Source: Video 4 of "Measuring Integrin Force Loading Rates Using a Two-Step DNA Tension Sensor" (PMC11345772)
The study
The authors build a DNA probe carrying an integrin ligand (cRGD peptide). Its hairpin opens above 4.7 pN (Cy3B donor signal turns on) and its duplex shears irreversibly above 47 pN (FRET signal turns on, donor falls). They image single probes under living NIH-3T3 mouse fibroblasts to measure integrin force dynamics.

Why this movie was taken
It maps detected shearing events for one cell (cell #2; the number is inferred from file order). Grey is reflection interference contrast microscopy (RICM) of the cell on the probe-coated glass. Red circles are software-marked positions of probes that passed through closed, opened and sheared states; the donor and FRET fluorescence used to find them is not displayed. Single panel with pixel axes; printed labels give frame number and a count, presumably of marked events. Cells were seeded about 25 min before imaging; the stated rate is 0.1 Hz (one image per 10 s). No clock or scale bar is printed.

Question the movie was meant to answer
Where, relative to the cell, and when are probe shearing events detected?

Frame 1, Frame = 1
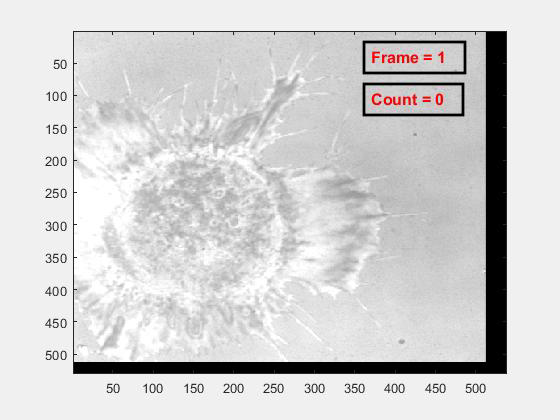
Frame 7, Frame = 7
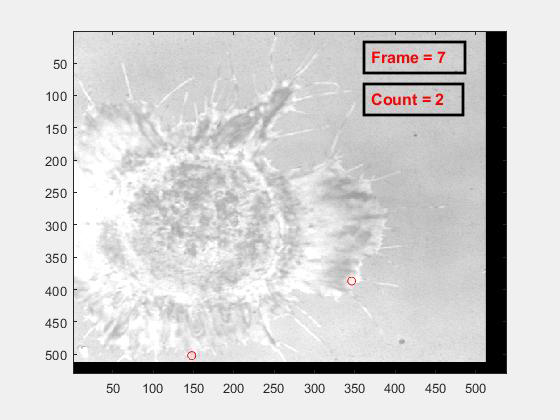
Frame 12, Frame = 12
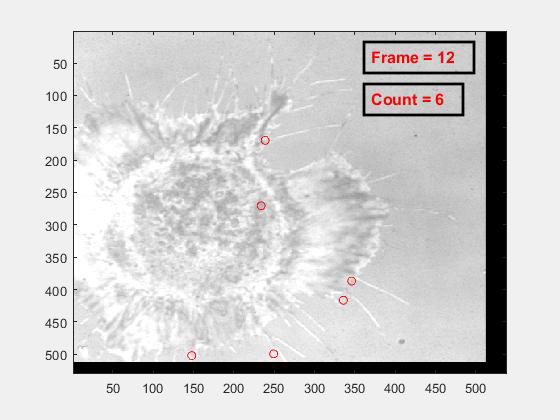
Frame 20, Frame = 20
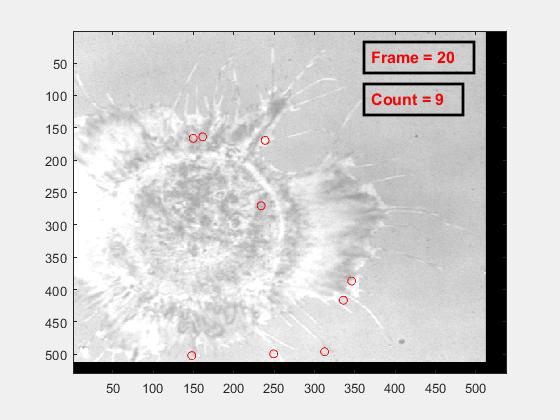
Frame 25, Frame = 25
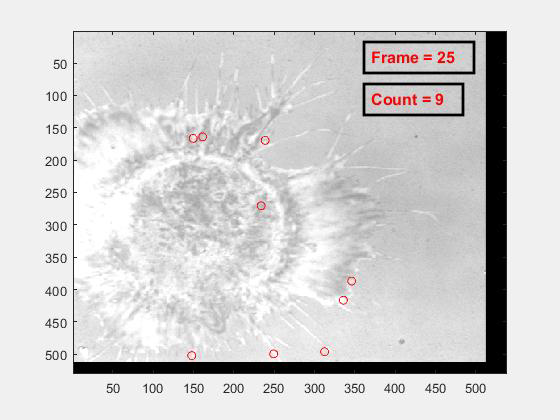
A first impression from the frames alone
Scored shearing and inward movement fall by a similar factor across the jump. Seen: 16 marks accrue in frames 1-46 and 17 in frames 48-209, so marks per frame drop about 3.3-fold. The earlier notes put the drop in inward texture movement per frame at about threefold. Inference: a shorter image interval is the simplest cause. Even so, faster imaging should catch more brief opened states and so raise events per unit time. The near match suggests either that most scored opened states already outlast an image interval or that better sampling is offset by bleaching or depletion. If the stated 0.1 Hz held throughout, shearing and flow really slowed together, so shearing might scale with distance of actin slip rather than with time. Small counts make the ratio imprecise.

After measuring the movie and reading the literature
Movie's timebase probably changes threefold at frame 47
In this one cell's movie, both motion and bond-rupture marks become about three times slower per frame after a break, most likely because pictures were then taken about three times as often, although no timestamps are available to prove it.

The test that would settle this, reading timestamps, cannot be run, and the paper's stated one image per 10 s speaks against my reading. What follows concerns one cell and one break.

The movie marks where integrin-bound DNA probes are pulled apart under a spreading fibroblast. The first reader saw marks and inward texture movement fall about threefold per frame after a jump at frames 46-47. That is there. Sixteen marks appear in frames 1-46, seven at the jump and 17 in frames 48-209, a per-frame ratio of 3.3 (95% CI 1.6-7.0, too narrow if marks cluster). At 8 angles in the right lamella, texture moves about as far in one early frame as in three later ones.

Did the cell or the camera slow? I measured how fast the RICM pattern stops resembling itself. Early correlations at one, two, four and eight frames match later ones at three, six, twelve and twenty-four, and survive masking and re-registration. The same measure gives 3.3-3.4 at this break but only 0.5-1.6 at 20 artificial cuts in this and two other movies. Most of the cell shares it: 31 of 41 tiles lie between 2 and 4.5 at lag two. The rest do not, and regions diverge at long lags and late in the movie. The step takes one transition, does not recover, and leaves the background unmoved.

The jump holds about 50 later-frame equivalents of change. On that clock marks accrue steadily: 0.116, 0.14 and 0.105 per frame before, during and after. A pause plus a shorter interval explains this most simply.

Flow gives an absolute hint. Later flow is about 7 nm/s at 10 s per frame, near the 10.1 nm/s reported for fibroblasts on RGD tethers; early flow matches only at about 30 s. The SI lists 10, 20 and 60 s, not 30, and labels the eight-cell set 10 s. So the ratio is measured; the seconds, and the cause, are inferred.

That shearing follows slip distance gains no support, because time and flow scale together. Nor can a sampling effect be judged: the rescaled ratio, 1.10, spans 0.52-2.33.

If early frames were about 30 s apart, opened times for up to 16 events, and any spanning the gap, would be understated on a 10 s clock. Cell #2 supplies 40 of 138 events, many short (Fig S25). I have no traces to test this. None of five other movies shows a clean threefold rescaling, though drift spoils the test in three.

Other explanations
(a) Real slowing of the whole cell during the pause at constant 0.1 Hz (cooling, medium change, light damage), about 8%. FOR: stated rate; cooling slows many processes; regional factors are not perfectly equal. AGAINST: near-threefold step with no recovery; flow and flicker alike; early flow would be about 21 nm/s.

(b) Shearing follows slip distance rather than time. Untestable here: events per unit flow and per rescaled time are both constant within a twofold error, and the two clocks scale together.

(c) Faster sampling finds more events but bleaching or depletion hides it. Untested and not needed; the rescaled CI 0.52-2.33 would hide a twofold change either way. Fluorescence is not displayed.

(d) Scoring settings changed at the break. AGAINST: the SI says parameters were applied uniformly, and RICM motion would be unaffected. Not independently testable.

(e) Chance in the marks alone: p=0.001 assuming independence, weaker given clustering; cannot explain the RICM result.

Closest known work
PMC11345772 (source, opened): nearest. Same data; reports that several frame intervals were used, but not a change within this movie, and no RICM flow. What is left: the inferred threefold change in this one movie.
PMC9719539 (opened passages): fibroblasts on RGD-TGT, retrograde flow 10.1 nm/s plus TGT rupture; compares integrins, not event rate against flow in time. Used here as a speed reference; different cell line.
PMC10977658 (opened passages): single-molecule loading rate 0.99 pN/s, discusses actin flow; passages read contain no event-rate against frame-rate test.
PMC11950791 (opened passages): review; loading rate = stiffness x actomyosin pulling speed, so a flow-shearing link is already expected.

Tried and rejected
Frame-difference level alone mixes noise with motion, so lagged correlation and kymographs were used. Automatic count-label detection was incomplete, so printed counts were used. Background window: static, no usable stretch. Cross-cell turnover as an absolute clock: raw cell #1 at 20 s (0.911) matches this movie's later lag 2 (0.907), but masked it is 0.868 against 0.904 and other cells vary widely, so it was dropped. Before/after tests in cells #3, 4 and 5 were spoiled by drift. A uniform factor everywhere and at all lags was not upheld: regions diverge at long lags and late frames and 10 of 41 tiles fall outside 2-4.5 at lag 2. A check failed on a software argument and was rerun as a check. Fig S24's 40-event set was first suspected to be this cell; its 636-frame axis shows it is cell #1.

